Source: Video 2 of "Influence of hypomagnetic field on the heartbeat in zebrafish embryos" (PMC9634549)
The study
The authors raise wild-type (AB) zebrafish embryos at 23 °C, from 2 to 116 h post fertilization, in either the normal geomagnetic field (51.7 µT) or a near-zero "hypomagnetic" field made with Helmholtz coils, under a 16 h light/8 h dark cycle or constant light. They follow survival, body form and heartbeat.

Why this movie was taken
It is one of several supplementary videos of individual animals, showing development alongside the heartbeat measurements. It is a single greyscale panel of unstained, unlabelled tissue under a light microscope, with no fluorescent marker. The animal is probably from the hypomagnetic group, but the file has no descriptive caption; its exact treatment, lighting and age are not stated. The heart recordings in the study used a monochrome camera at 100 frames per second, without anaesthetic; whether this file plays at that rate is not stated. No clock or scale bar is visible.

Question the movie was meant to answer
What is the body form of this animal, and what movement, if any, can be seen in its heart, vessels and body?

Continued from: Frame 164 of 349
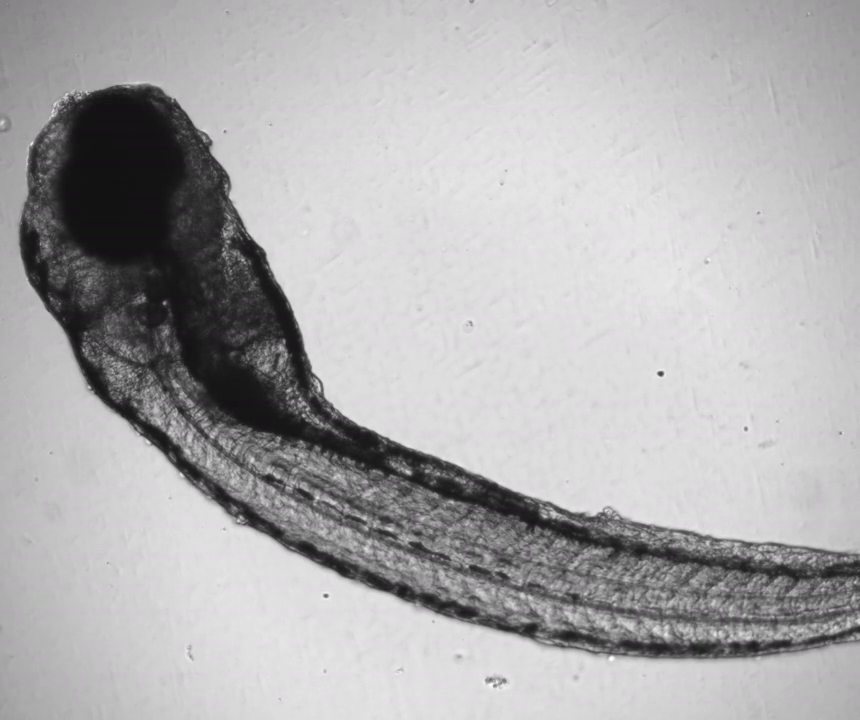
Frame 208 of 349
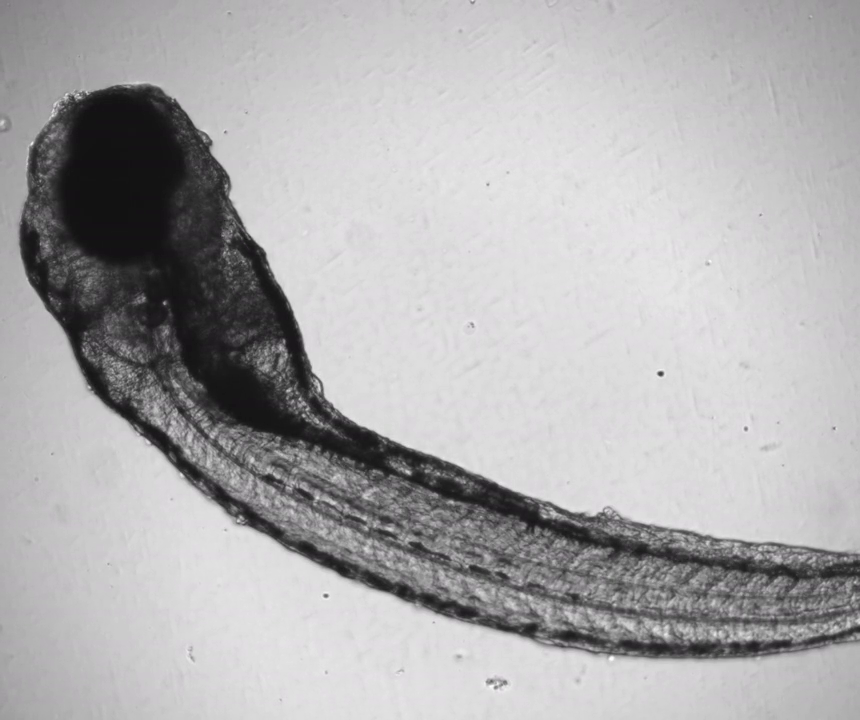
The larva's heart keeps its rhythm, with a beat near frame 182 and the next starting at 208. The aortic cells slow to a minimum near 178, surge toward the tail by 188, and slow again by 204, so the pulse in the vessel follows the heart cycle for cycle. The beats are 26 to 27 frames apart, with little variation.

In one intersegmental vessel at mid-trunk, cells pass one at a time down toward the axial vessels, which would make it a vein draining the muscle. The posterior cardinal vein collects such blood and carries it steadily headward. The small vessels are therefore perfused as well as the large ones.

Small specks drift slowly in the medium, but the muscle blocks, the rear abdomen and the skin bleb do not move with them. The unchanged ventral bend increasingly resembles a fixed curvature, since a held posture would need sustained muscle contraction, though it is not excluded.

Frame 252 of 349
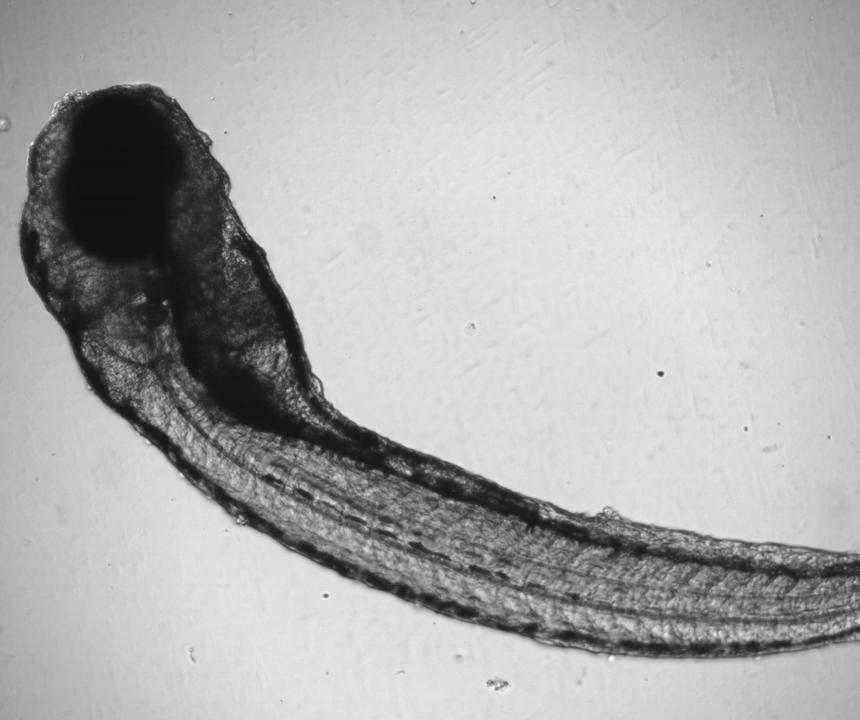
The larva's heart beats at frame 208 and again near 236, and the blood follows. Each outward push of the throat margin leads to a tailward surge in the dorsal aorta, near frames 216 and 243, with slower flow in between. The cardinal vein streams toward the head at an almost constant rate. The heart region near frame 219 is at its brightest, at the point of the cycle when its front part has probably emptied.

The pulse weakens along the trunk: aortic cells near the abdomen are fast and never stop, whereas behind the vent they creep and nearly rest between beats. Loss of blood into intersegmental vessels and friction along the vessel would both produce this gradient.

The trunk shows no twitch or gut wave, and the muscle blocks stay in place while a speck drifts in the medium. The unchanged bend further favours fixed curvature in an animal whose circulation works.

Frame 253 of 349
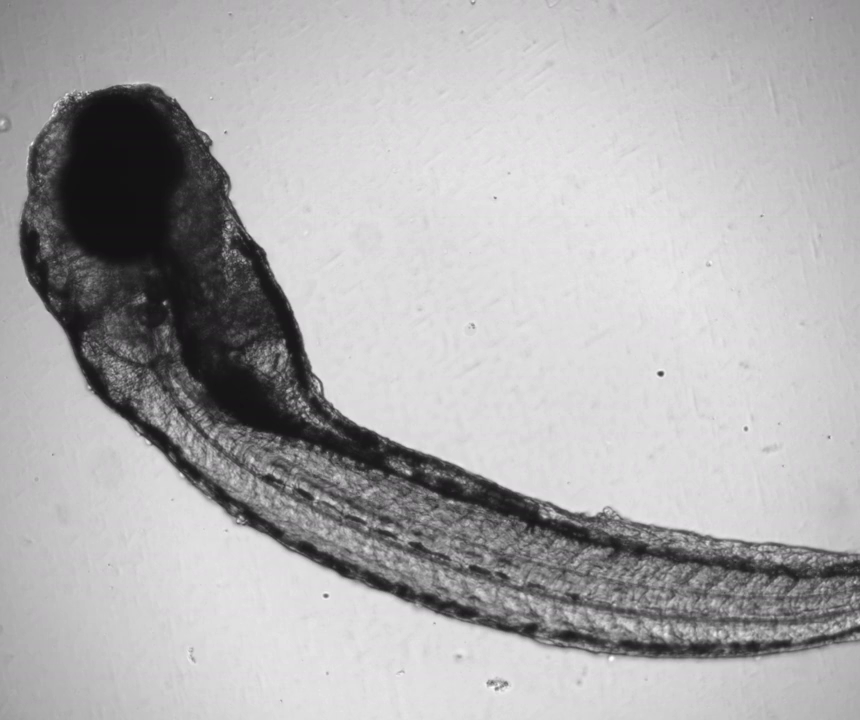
The larva's blood moves measurably even in this single frame step. Cells in the dorsal aorta advance toward the tail, and those in the cardinal vein shift a shorter way toward the head, while the rear abdomen, the skin bleb and the lateral melanophores keep their spacing. The step falls late in the cycle, when the aortic flow is decreasing.

One frame is about a twenty-sixth of a heartbeat, so the heart itself shows no clear change, and the step adds nothing about its rhythm. No gut wave or muscle twitch is seen, and the ventral bend is held.

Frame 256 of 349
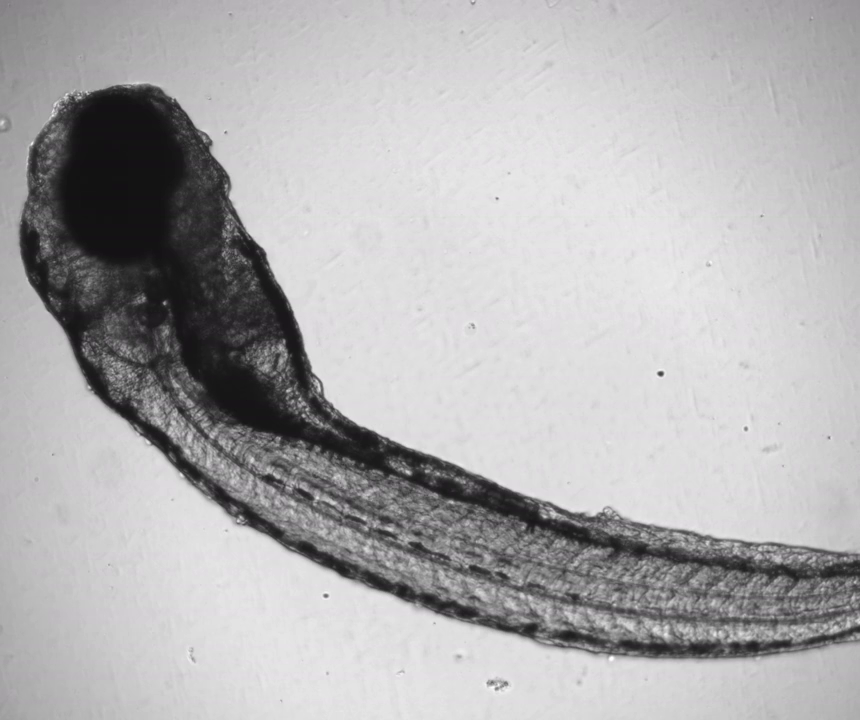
The larva's heart is close to the end of filling, and the blood keeps moving over these three frame steps. Cells in the dorsal aorta continue toward the tail at a modest speed, and cells in the cardinal vein continue toward the head. The throat margin has drawn nearly all the way inward, which in the earlier cycles came just before a beat.

The trunk muscle, the rear abdomen and the skin bleb do not move. The interval is 0.03 s at 100 frames per second, or 0.1 s at ordinary video speed, so a beat need not fall in it; persisting aortic flow is what shows that the circulation has not paused.

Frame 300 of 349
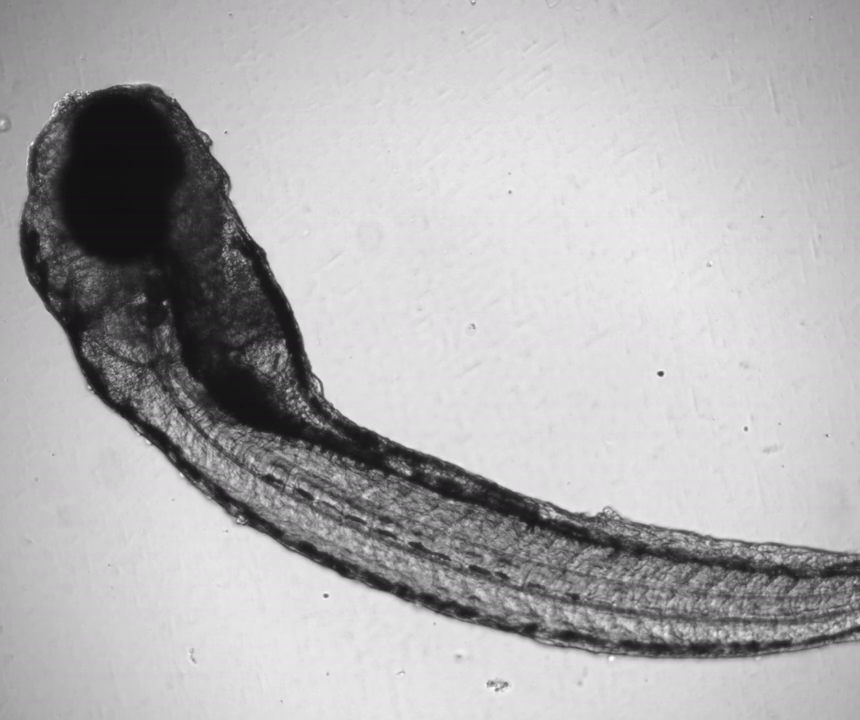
The larva's heart beats twice in these 44 frames, near 261 and 286, and blood surges along the dorsal aorta a few frames after each, near 268 and 292. The posterior cardinal vein returns cells toward the head at an even rate, and single cells pass down an intersegmental vessel at mid-trunk. Pump, arteries, small vessels and veins are thus all working.

By now eleven beats have come at intervals of 25 to 28 frames, so the rhythm is regular, with no pause or dropped beat. That is about 3.8 beats per second if the file plays at 100 frames per second, or 1.1 at ordinary video speed. Zebrafish embryos at 28 °C, without anaesthetic, average about 3.3 per second (PMC7005164), and cooler water slows the heart, so the file alone cannot settle which timing is right.

The trunk muscle and gut stay still and the ventral bend persists. A bent body has therefore not prevented a functioning circulation, and the movie cannot show whether the magnetic field played a part.

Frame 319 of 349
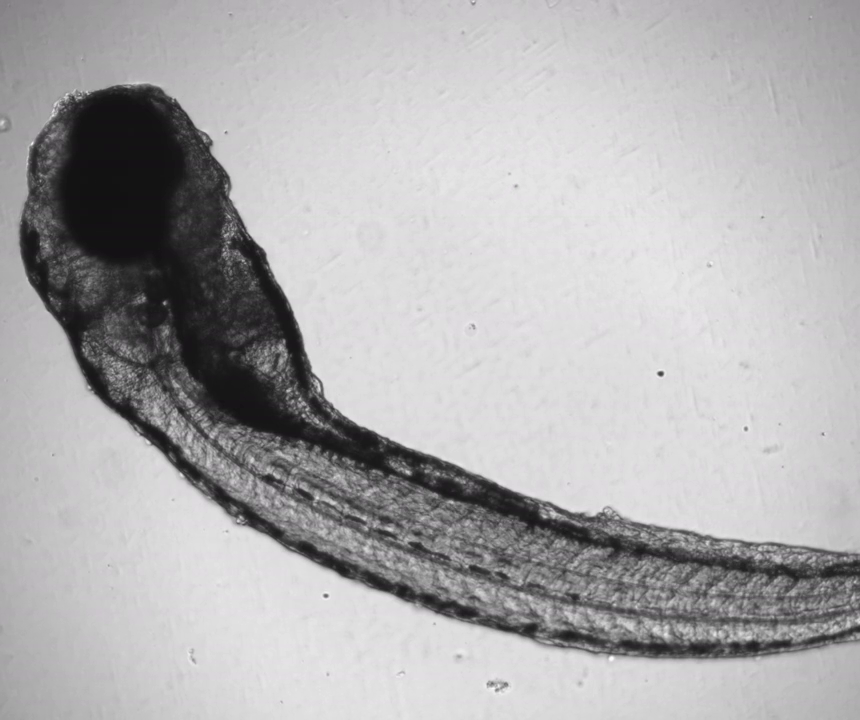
The larva's heart beats once more, near frame 313. Before it, the throat margin draws inward and blood cells in the dorsal aorta slow to a minimum near frame 309; after it, the margin pushes out and the aortic cells run toward the tail at high speed by 319. The pale heart region changes with the same cycle, its front part dulling just after the push as that chamber probably fills.

The heart region's shape changes are small, because pigment covers part of it, but the timing against the aorta leaves little doubt that they are contractions. The cardinal vein carries cells evenly toward the head. The belly wall behind the heart, the rear abdomen, the skin bleb and the eye edge stay in place, and the unchanged bend still favours fixed curvature.

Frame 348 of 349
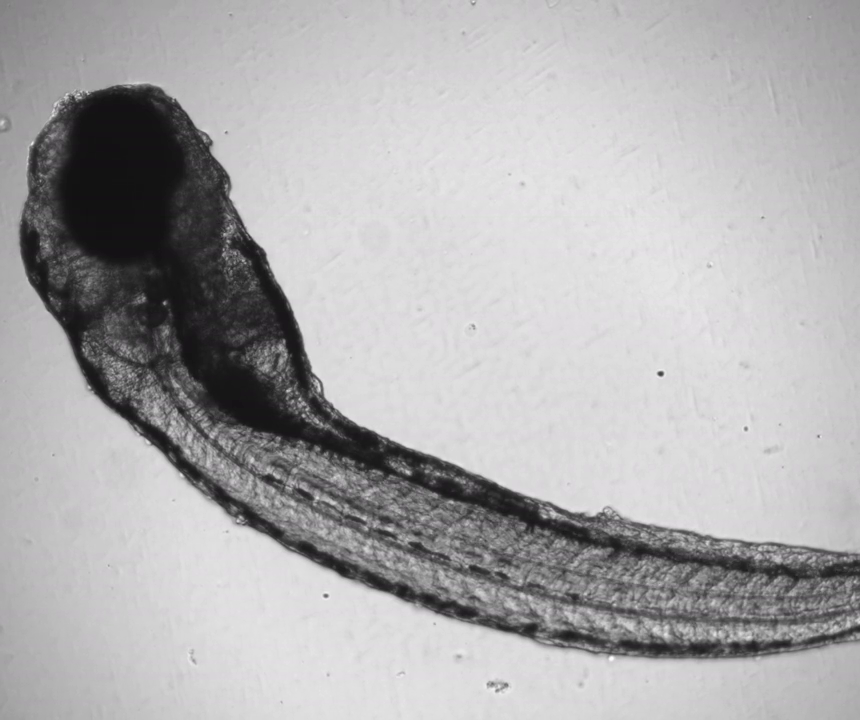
The larva's heart beats again near frame 337, one cycle after the beat at 313, while its trunk stays inert. The aortic surge that peaked near 319 dies away to a minimum near 333 as the throat margin draws inward, then the margin pushes out and the aortic cells accelerate toward the tail once more. The pale heart region brightens and dulls within this cycle; its front and rear parts change at different moments, so brief swings seen there are phases of one beat rather than separate beats.

The cycle lasts about 24 frames here, slightly shorter than the average of 26. The cardinal vein keeps its steady headward flow. The eye edge, the rear abdomen and the skin bleb do not move, and no muscle twitch is seen.

The ventral bend has persisted through thirteen beats with no sign of relaxing, which is probably a fixed curvature. One animal cannot show whether the magnetic field caused it.

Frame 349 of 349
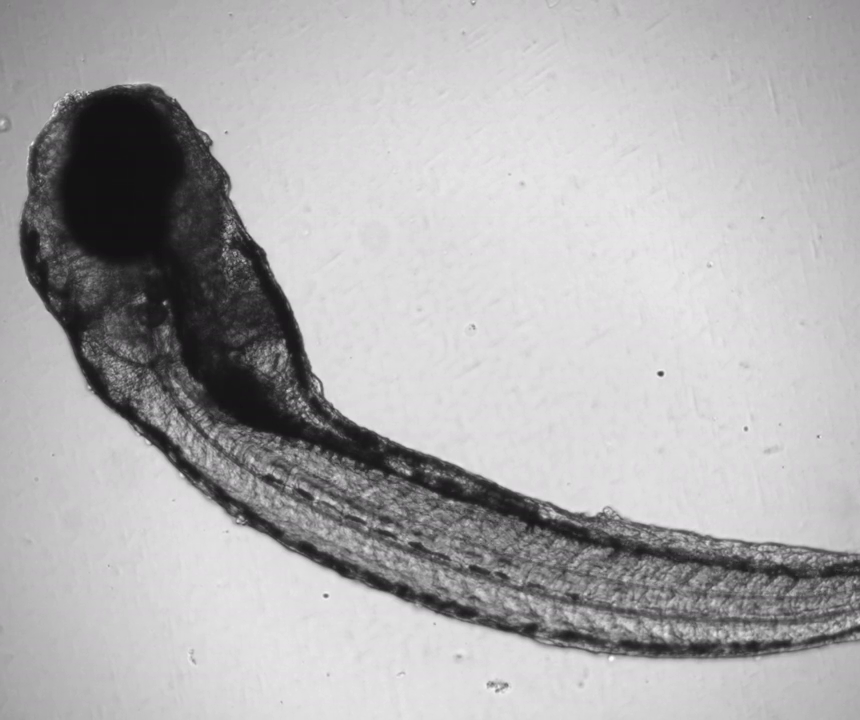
The larva's blood advances over this last frame step while its body stays still. Cells in the dorsal aorta move toward the tail and cells in the cardinal vein toward the head, each about twice as far as in the step before. A doubling in both directions at once suggests that the recording skipped time here rather than that the flow suddenly quickened.

Over the whole movie, the larva has a well-formed eye, notochord and segmented muscle, and a ventral bend that never relaxed, probably a fixed curvature. Its heart beat thirteen times at a regular interval of about 26 frames, each beat followed by a surge in the dorsal aorta, with steady return in the cardinal vein and cells passing through intersegmental vessels. The trunk muscle never twitched, so this is a quietly resting animal with a working heart and an effective circulation.

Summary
In a zebrafish larva, an atrium and ventricle contract in turn to drive blood out through the dorsal aorta and back by the cardinal veins, while segmented muscle along the notochord powers swimming. This larva has the parts expected for its stage: a densely pigmented eye, chevron-shaped muscle blocks, a continuous notochord and three melanophore stripes. Its trunk bends toward the belly from frame 1 to 349 and never relaxes, and the muscle never twitches. Its heart beats thirteen times, near frames 22, 50, 78, 104, 129, 155, 182, 208, 236, 261, 286, 313 and 337. At each beat the throat margin pushes outward, and blood cells in the dorsal aorta then surge toward the tail, speeding up about threefold near the abdomen. The posterior cardinal vein returns cells toward the head almost evenly, and single cells pass along intersegmental vessels. In the first frames compression hides most of this. The 349 frames last about 3.5 s at 100 frames per second, or 12 s at ordinary video speed.

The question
The movie answers it. Body form: a well-differentiated larva with a ventral bend, no obvious pericardial swelling and no clearly inflated swim bladder. The bend is the same in frames 1, 62, 146, 253 and 349, so it is probably a fixed curvature, though a held posture is not excluded. Heart: regular beats about 26 frames apart (24 to 28), with no dropped beat. That is about 3.8 per second (about 229 per minute) at 100 frames per second, or 1.1 per second (about 69 per minute) at 30; embryos at 28 °C without anaesthetic average about 197 per minute (PMC7005164), so the true rate depends on the unstated timing. Vessels: pulsatile tailward flow in the aorta and steady headward flow in the vein. Body: no movement. The chambers cannot be outlined well enough to measure stroke volume, and without a control of known treatment no effect of the magnetic field can be judged.

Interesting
First, the trunk curves ventrally although the circulation works and the muscle blocks are regular, so heart failure is an unlikely cause of the bend at this stage. In other zebrafish work, loss of the Reissner fiber curves the body axis (PMC6089837), and so does impaired cilia motility (PMC7240301). That cause here is a guess; persistence of the bend is fairly certain. Straightness after touch, Reissner fiber staining and cilia imaging would test it.

Second, the aortic pulse fades along the trunk: near the abdomen cells slow between beats but keep moving, while behind the vent they almost rest, and the vein hardly pulses. Published 4-day larvae show the same contrast between a strongly pulsatile aorta and a steadier vein (PMC9719527). Blood lost to intersegmental vessels and resistance in small vessels probably explain it. Confidence in the gradient is high, in its cause moderate; tracking labelled red cells through each side vessel would test it.

Third, no swim bladder is clearly inflated, although the yolk no longer bulges. Larvae normally swim to the surface and take in air to inflate it (PMC10281257), so a bent, inactive larva might fail, or development at 23 °C may simply be slow. Confidence is low, because pigment could hide it and age is unknown. Stage-matched siblings, given access to the surface and imaged daily, would separate delay from failure.

